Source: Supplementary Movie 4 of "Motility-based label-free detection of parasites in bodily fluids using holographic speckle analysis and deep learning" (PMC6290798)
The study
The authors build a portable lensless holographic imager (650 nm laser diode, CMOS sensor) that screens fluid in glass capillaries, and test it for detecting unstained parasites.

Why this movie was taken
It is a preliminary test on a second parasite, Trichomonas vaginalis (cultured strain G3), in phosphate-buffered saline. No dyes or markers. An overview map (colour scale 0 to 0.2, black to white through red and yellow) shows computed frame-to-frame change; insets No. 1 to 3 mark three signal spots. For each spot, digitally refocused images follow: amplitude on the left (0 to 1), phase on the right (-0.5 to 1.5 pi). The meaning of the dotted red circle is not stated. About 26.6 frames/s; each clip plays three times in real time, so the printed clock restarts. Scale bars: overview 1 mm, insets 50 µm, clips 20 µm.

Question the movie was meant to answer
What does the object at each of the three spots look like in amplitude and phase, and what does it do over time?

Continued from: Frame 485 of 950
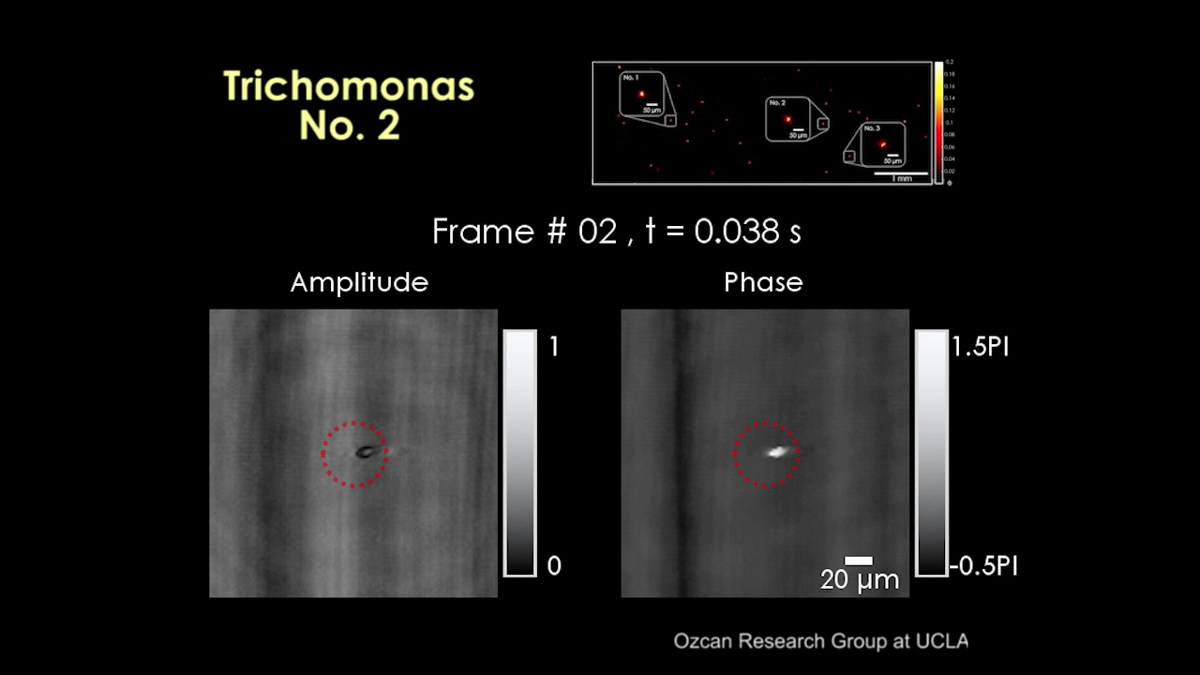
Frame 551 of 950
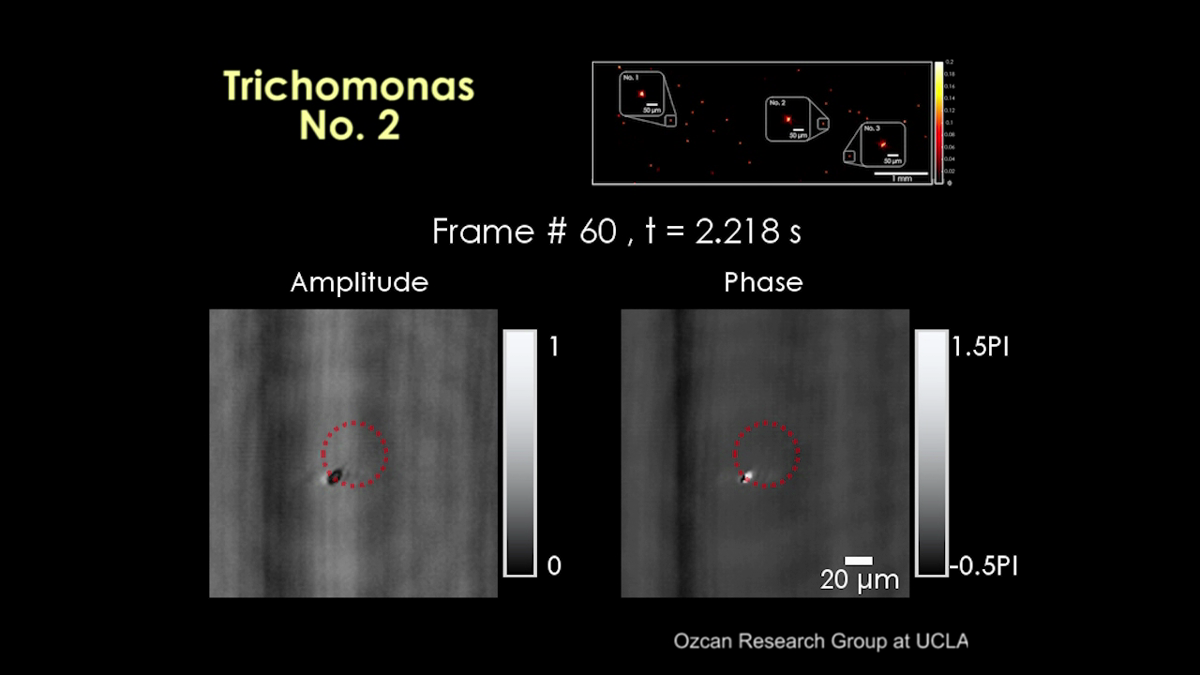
The *Trichomonas* at spot No. 2 swims and steers, covering about 28 µm net in 2.2 s, roughly two body lengths and nearly twice the displacement of No. 1. For the first 0.35 s it rocks back and forth by about 2 µm with almost no net progress, then it moves at about 10 to 20 µm/s along a zigzag path. Throughout, the body jerks by about 1 µm, sometimes 2 µm, four or five times a second, probably recoil from flagellar strokes that are not themselves resolved. Its long axis turns with each change of course: nearly level at first, steep by 0.7 to 0.9 s as the cell veers off, shallow again by 1.3 to 1.8 s, and steep once more near the end.

This coupling of body axis to heading favours lengthwise swimming, since uniform drift would not change course with the cell. Unequal strokes of the front flagella and undulating membrane probably swing the body from side to side, as in No. 1. The leading end may therefore be the flagellated one, though no flagella are resolved.

The dark specks that come and go within the phase image through most of the clip are probably phase-wrapping or focus errors, so they should not be read as vacuoles.

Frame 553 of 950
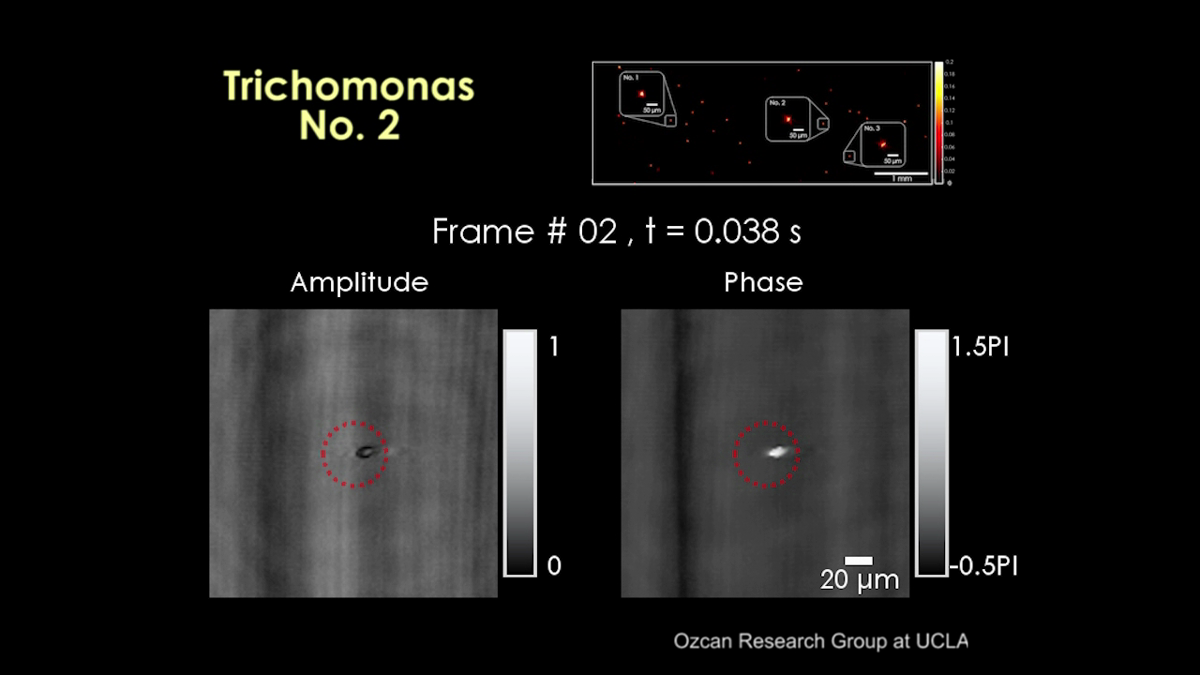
The *Trichomonas* at spot No. 2 has not darted back. Its recording has restarted at 0.038 s, and a real 29 µm return in two frames would need nearly 400 µm/s, about twenty times its fastest pace in this clip.

Seeing the start and end states together adds a clue about polarity. The cell starts drawn out and nearly level, with its tapered end pointing away from where it will end up. It finishes shorter and steeply tilted, with its long axis roughly along its net displacement. If the taper is the axostyle-bearing rear, the blunter end faces the side toward which the cell travels, as expected for pulling by front flagella. This remains tentative, because the body turns in between, the taper could be partly scattered light, and no flagella are resolved.

The shorter final outline could mean that the cell has tipped in depth or contracted. The disrupted late phase signal cannot decide between these.

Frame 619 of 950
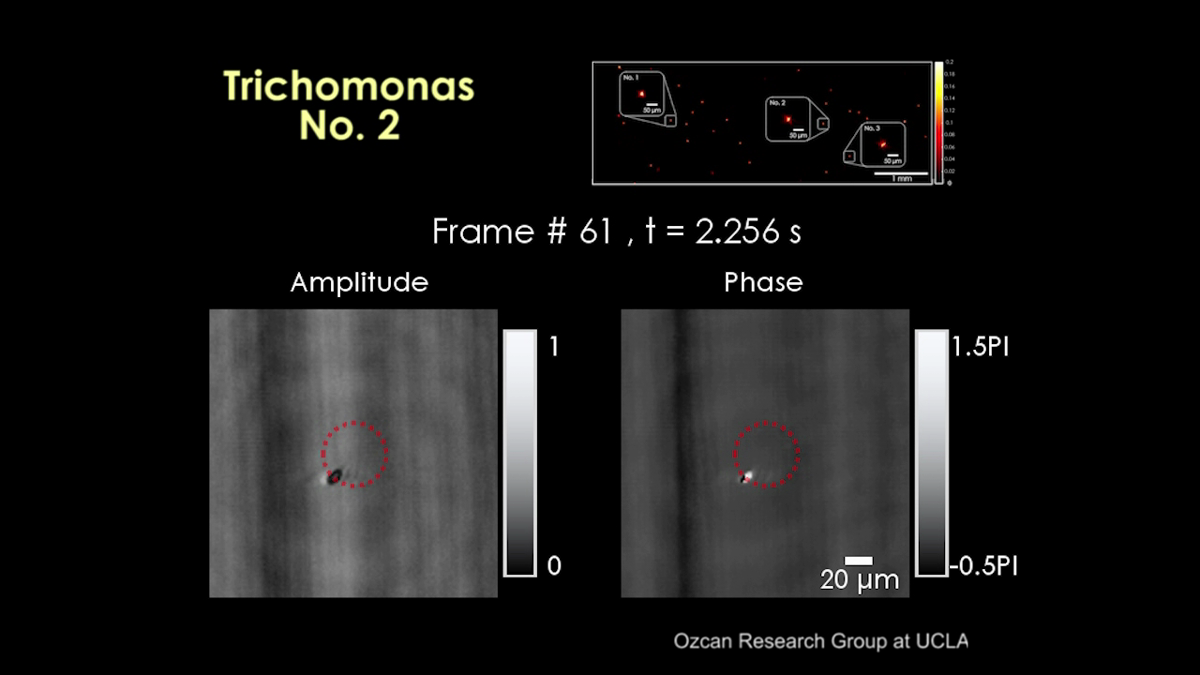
The *Trichomonas* at spot No. 2 adds no new swimming, because this is a replay, but its turns now look like rocking rather than tumbling. Its long axis goes from shallow to steep, back to level by about 1.6 s, then steep again, all within about a quarter turn. The same end therefore probably leads all along, which eases the earlier doubt about polarity. Travel slows to about 10 µm/s near 1.1 to 1.5 s as the axis swings back, then averages just under 20 µm/s to the end.

One swing takes over a second, several times slower than the body's quick jerks. Many slightly unequal strokes may add up, or the cell may follow a helix seen from the side; one and a half swings cannot establish a rhythm. In other work, trichomonads alternate nearly straight swimming with abrupt reorientations [PMC8630684].

The dark specks are not just late: the first appears by 0.075 s, and they recur from then on, mostly toward the leading end. If they are phase wrapping, light is delayed most there, perhaps by a thick, nucleus-bearing front, though focus errors remain possible.

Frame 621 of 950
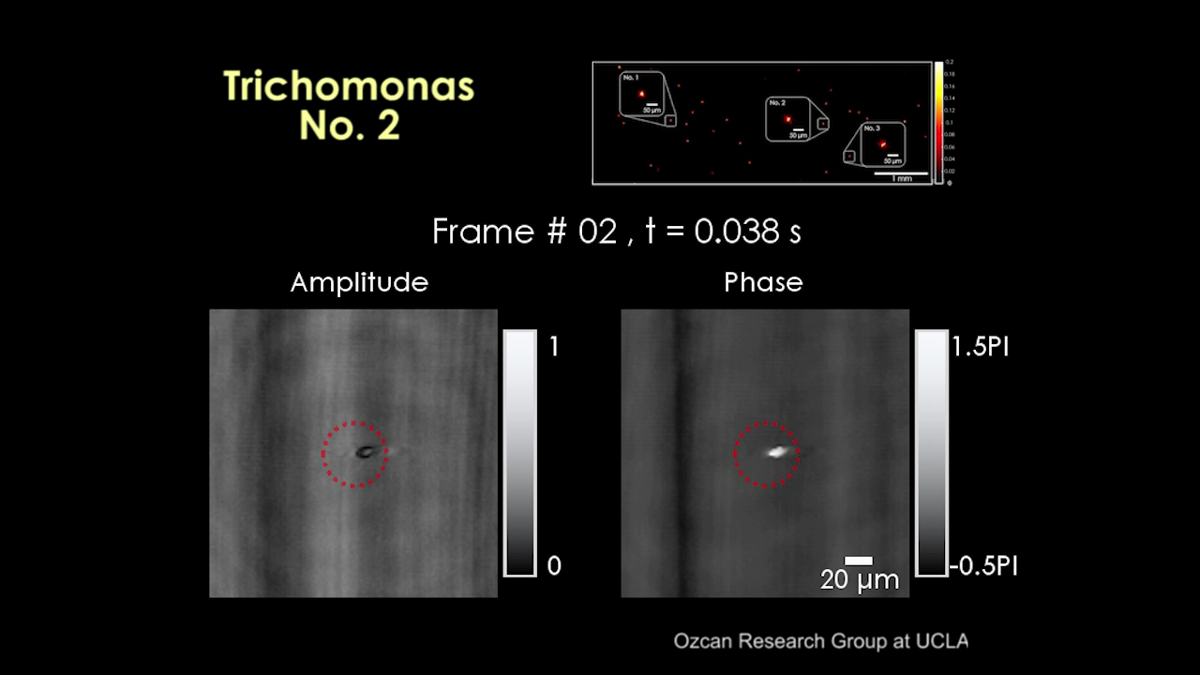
The *Trichomonas* at spot No. 2 has not returned to its start. The printed clock is back at 0.038 s, so this is the third play of one recording and adds no evidence that the cell repeats its route.

The two end states do offer a clue to its posture. At the start the cell is long, nearly level and evenly bright in phase; at the end it is shorter and steep, with a dark patch at the leading end. The phase scale spans exactly one full cycle, so a delay beyond 1.5 pi would wrap to black. At 650 nm that is about 0.5 µm of extra optical path, or roughly 10 to 16 µm of cytoplasm at a typical index difference of 0.03 to 0.05. The final shortening fits a body tipped in depth, or one contracted into a thicker shape. The dark patch adds little to that choice, because similar specks also appear while the cell is long and level, so this cell sits close to the wrapping limit in most postures and small focus errors could tip it over.

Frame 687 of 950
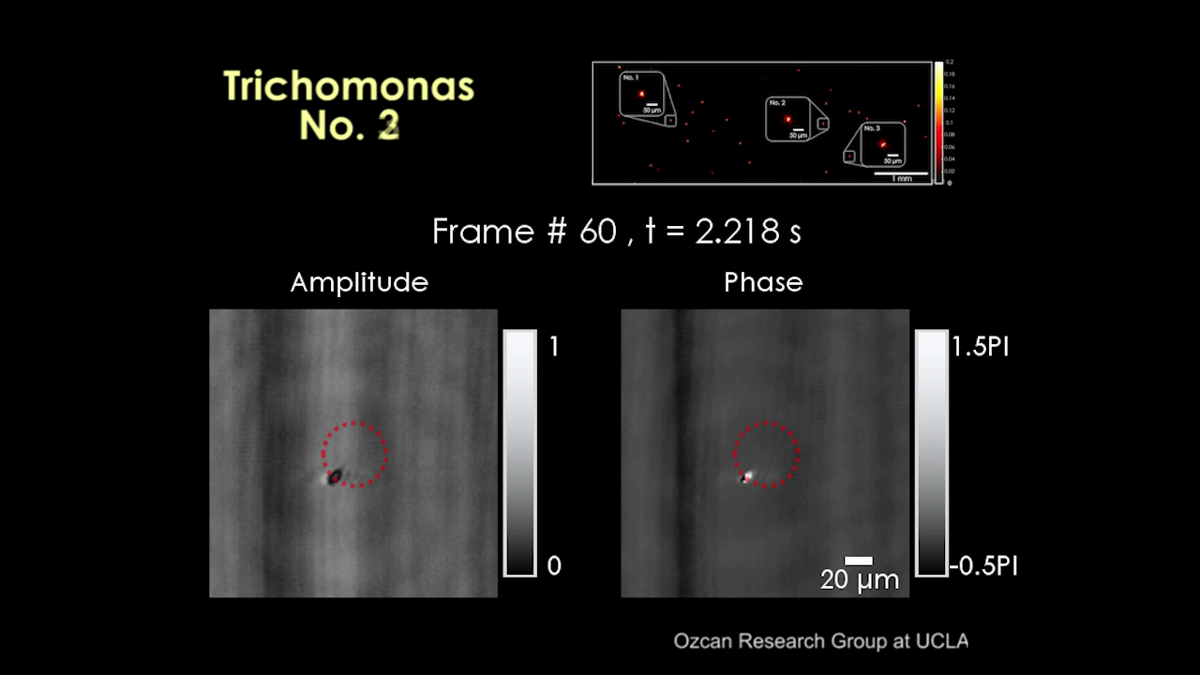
The *Trichomonas* at spot No. 2 does nothing new in this third play, but its pace suggests that thrust itself rises and falls. Until about 0.35 s it jerks forward and back with almost no net progress, even backing off by about 2 µm; it then runs at about 15 µm/s until 1.1 s, drops to about 10 µm/s until 1.5 s, and finishes at just under 20 µm/s.

Foreshortening explains this cell's slow spells less well than it did for No. 1, because the body is clearly elongated during both. A cell this small cannot coast: water's viscosity stops it almost at once, so its speed follows the net push of its flagella. The first spell still contains lively jerks, so the flagella were probably beating but with little net push, perhaps with forward and return strokes nearly cancelling. Each slow spell comes just before a new heading, so strokes may weaken or oppose one another as the cell reorients. A helical path or uneven fluid drift could still contribute, and the flagella remain unresolved.

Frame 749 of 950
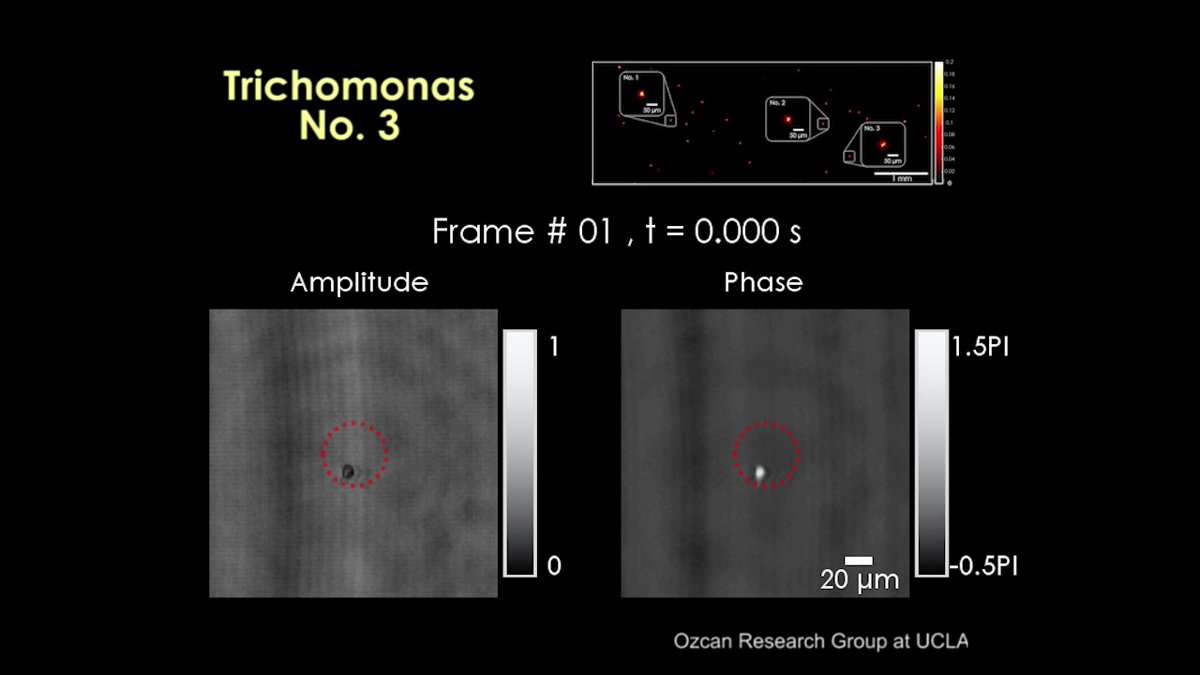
The object at spot No. 3 is probably a third single *Trichomonas*, so its shorter shape does not show No. 2 rounding up. Its bright body is roughly 9 µm long and slightly narrower, closer to No. 1's starting posture than to the drawn-out No. 2. A dark amplitude rim surrounds a somewhat paler interior, and the phase signal is compact and bright, as expected for a dense, unpigmented cell in saline.

One end of the steep body carries a faint, narrow extension in phase, which brings the whole length to about 13 µm before it meets the marker ring. It could be the tapered rear with the axostyle, as in the pear-shaped cells of other work [PMC8630684], but the axostyle itself is not resolved. The phase peak is near white without the dark patches seen in No. 2. If it has not wrapped, the delay fits roughly 10 µm or more of cytoplasm, so this cell may be plump or partly tipped toward the light path. The faint arcs beside it are probably diffraction.

This is time zero, so motion is still unseen. The elongated map spot suggests a shift or rotation, which the clip can now test.

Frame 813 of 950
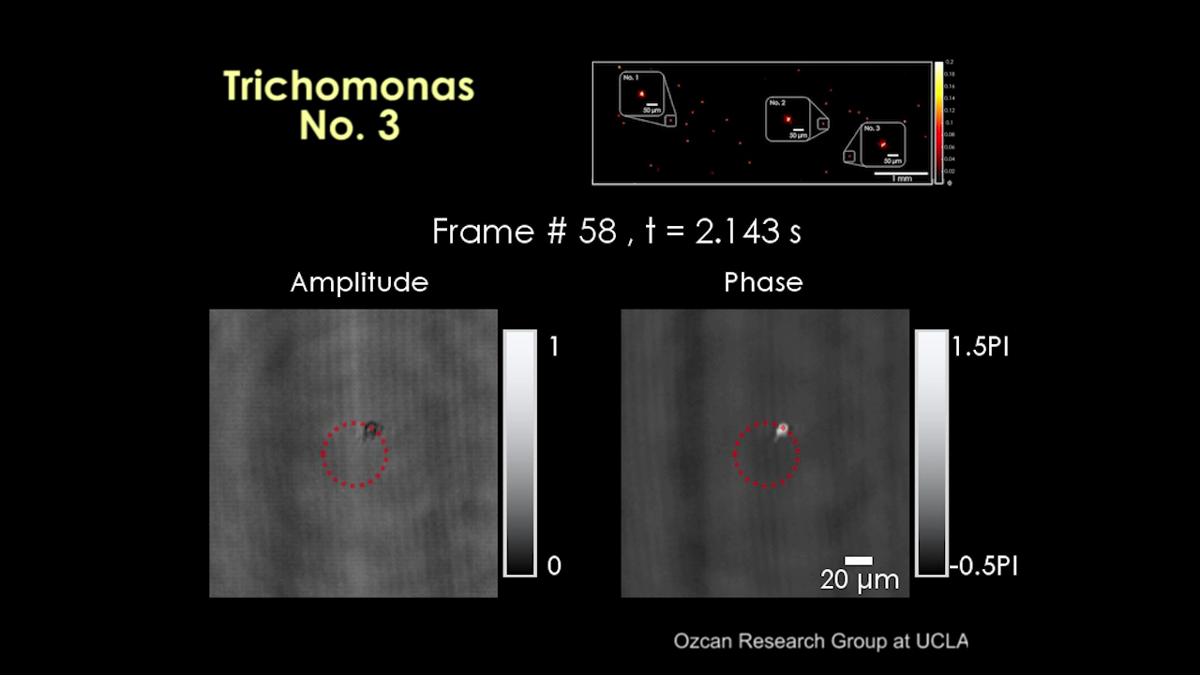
The *Trichomonas* at spot No. 3 swims with its blunt end forward, giving the clearest sign of polarity so far. It covers about 36 µm net in 2.14 s, roughly four lengths of its bright body. Averaged over quick jerks it moves at about 16 to 20 µm/s, slowing to about 11 µm/s between 1.1 and 1.5 s. The jerks, about 1 µm and at times 2 µm, four or five times a second, carry it forward and partly back and also sideways, probably recoil from flagellar strokes. A bright, rounded body leads, while the fainter, narrow end seen at time zero keeps trailing as the cell turns. That end is probably the tapered rear with the axostyle; the front flagella, still unresolved, would then be pulling, as known from other work.

The path weaves as the body axis swings: steep at first, shallow by 0.7 to 1.1 s as the cell veers sideways, then steep again. The same end leads throughout, so this is rocking, not tumbling. Uneven strokes or a helical path could cause it; uniform drift would not follow the axis. Such travel supports the shift suggested by the elongated map spot.

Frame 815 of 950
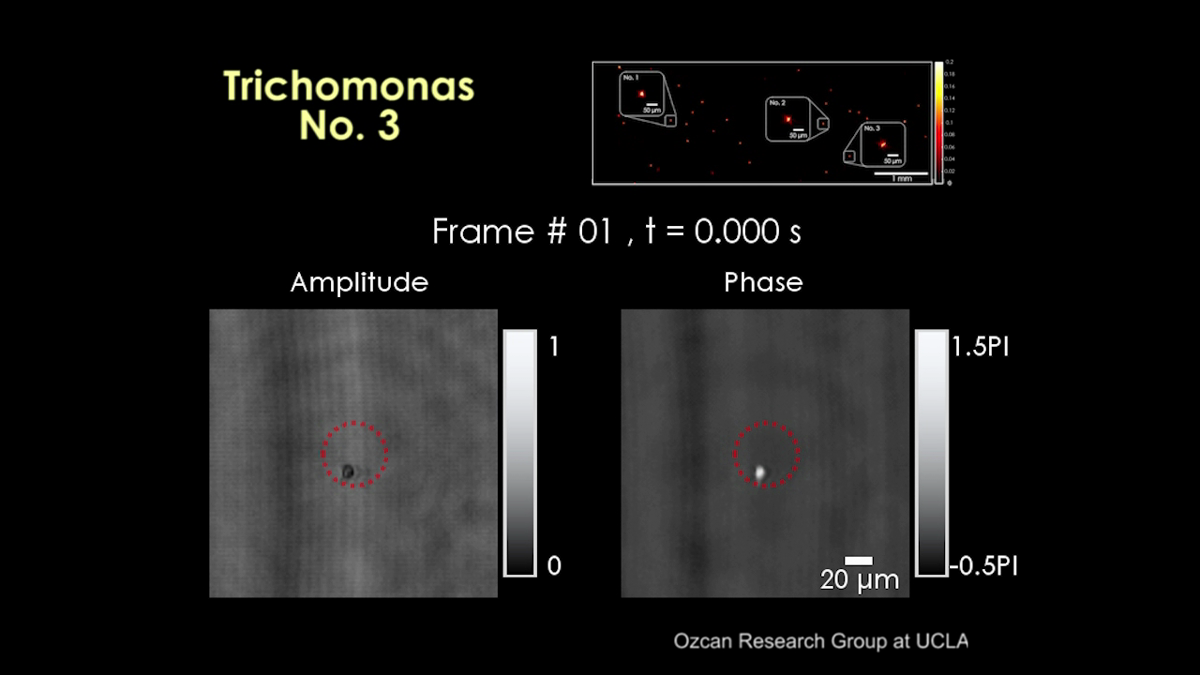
The *Trichomonas* at spot No. 3 has not swum back. Its clock reads 0.000 s again, so the second play has begun; a real return of about 36 µm in two frames would need about 500 µm/s, over twenty times its fastest sustained pace.

The two end states strengthen the polarity reading. At the end, the narrow end trails behind, with the rounded body in front. At the start the same narrow end already points backward, toward the marker ring, and the whole outline, tail included, is about 13 to 14 µm long both times. So the tail is a lasting part of the cell rather than something put out or exposed during the run. The body in front of it looks broader at the end, which could mean that a flattened cell has rolled, though changed focus could also widen it. Whether the tail contains the axostyle remains unresolved. The spot inside the final body is the overlaid ring, not a nucleus.

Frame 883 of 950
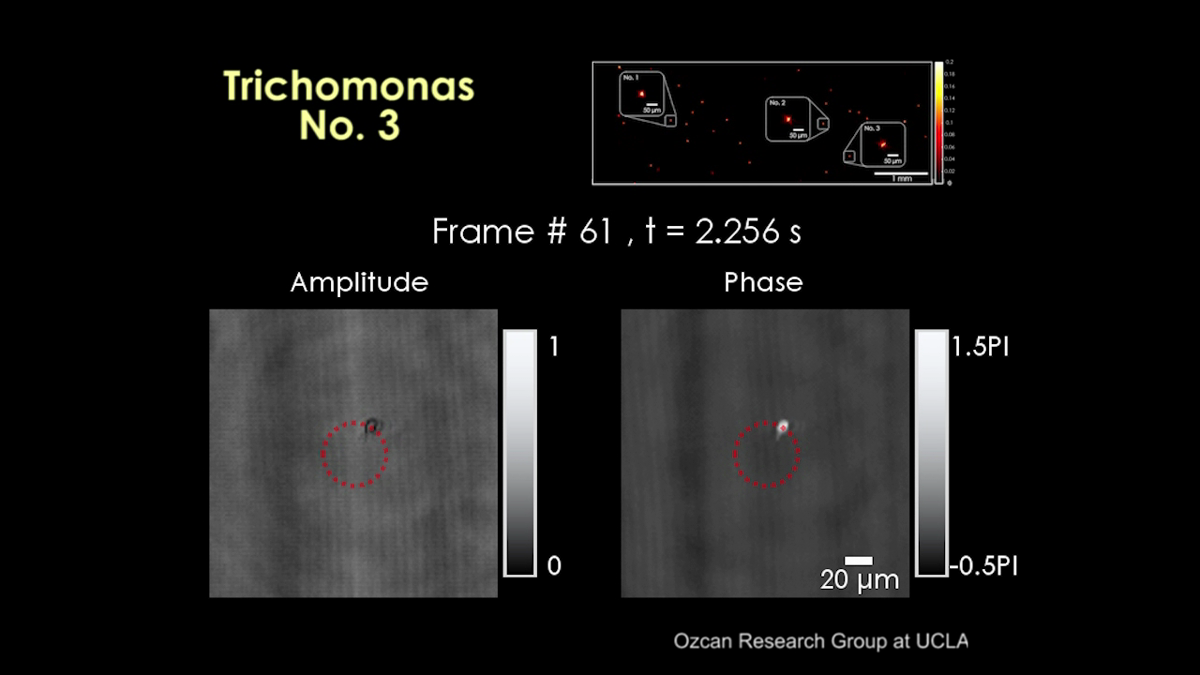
The *Trichomonas* at spot No. 3 adds no new swimming, as this is a replay, but its changing outline hints that it rolls about its long axis. The body starts narrow and bright, looks broader and dimmer in phase near 0.3 s, narrow and bright again from about 0.7 to 1.5 s, then broadest and dimmer near 1.9 s. A somewhat flattened cell would look like this, because light crosses more cytoplasm when it is seen edge-on. Rolling while the axis swings would fit a helical path, although a focus change or brief reshaping could look similar, and so few changes are not a rhythm.

The slow weaving costs little: with the jerks averaged out, the path is about 39 µm for 38 µm net. The jerks themselves nearly double the distance the body covers, so much of each stroke seems to be undone by the next recoil. Near 1.1 to 1.5 s, as the body swings back to steep, pace dips to about 11 µm/s and the heading turns with it. That fits thrust directed along the body, probably from the unresolved front flagella, with the narrow end still trailing.

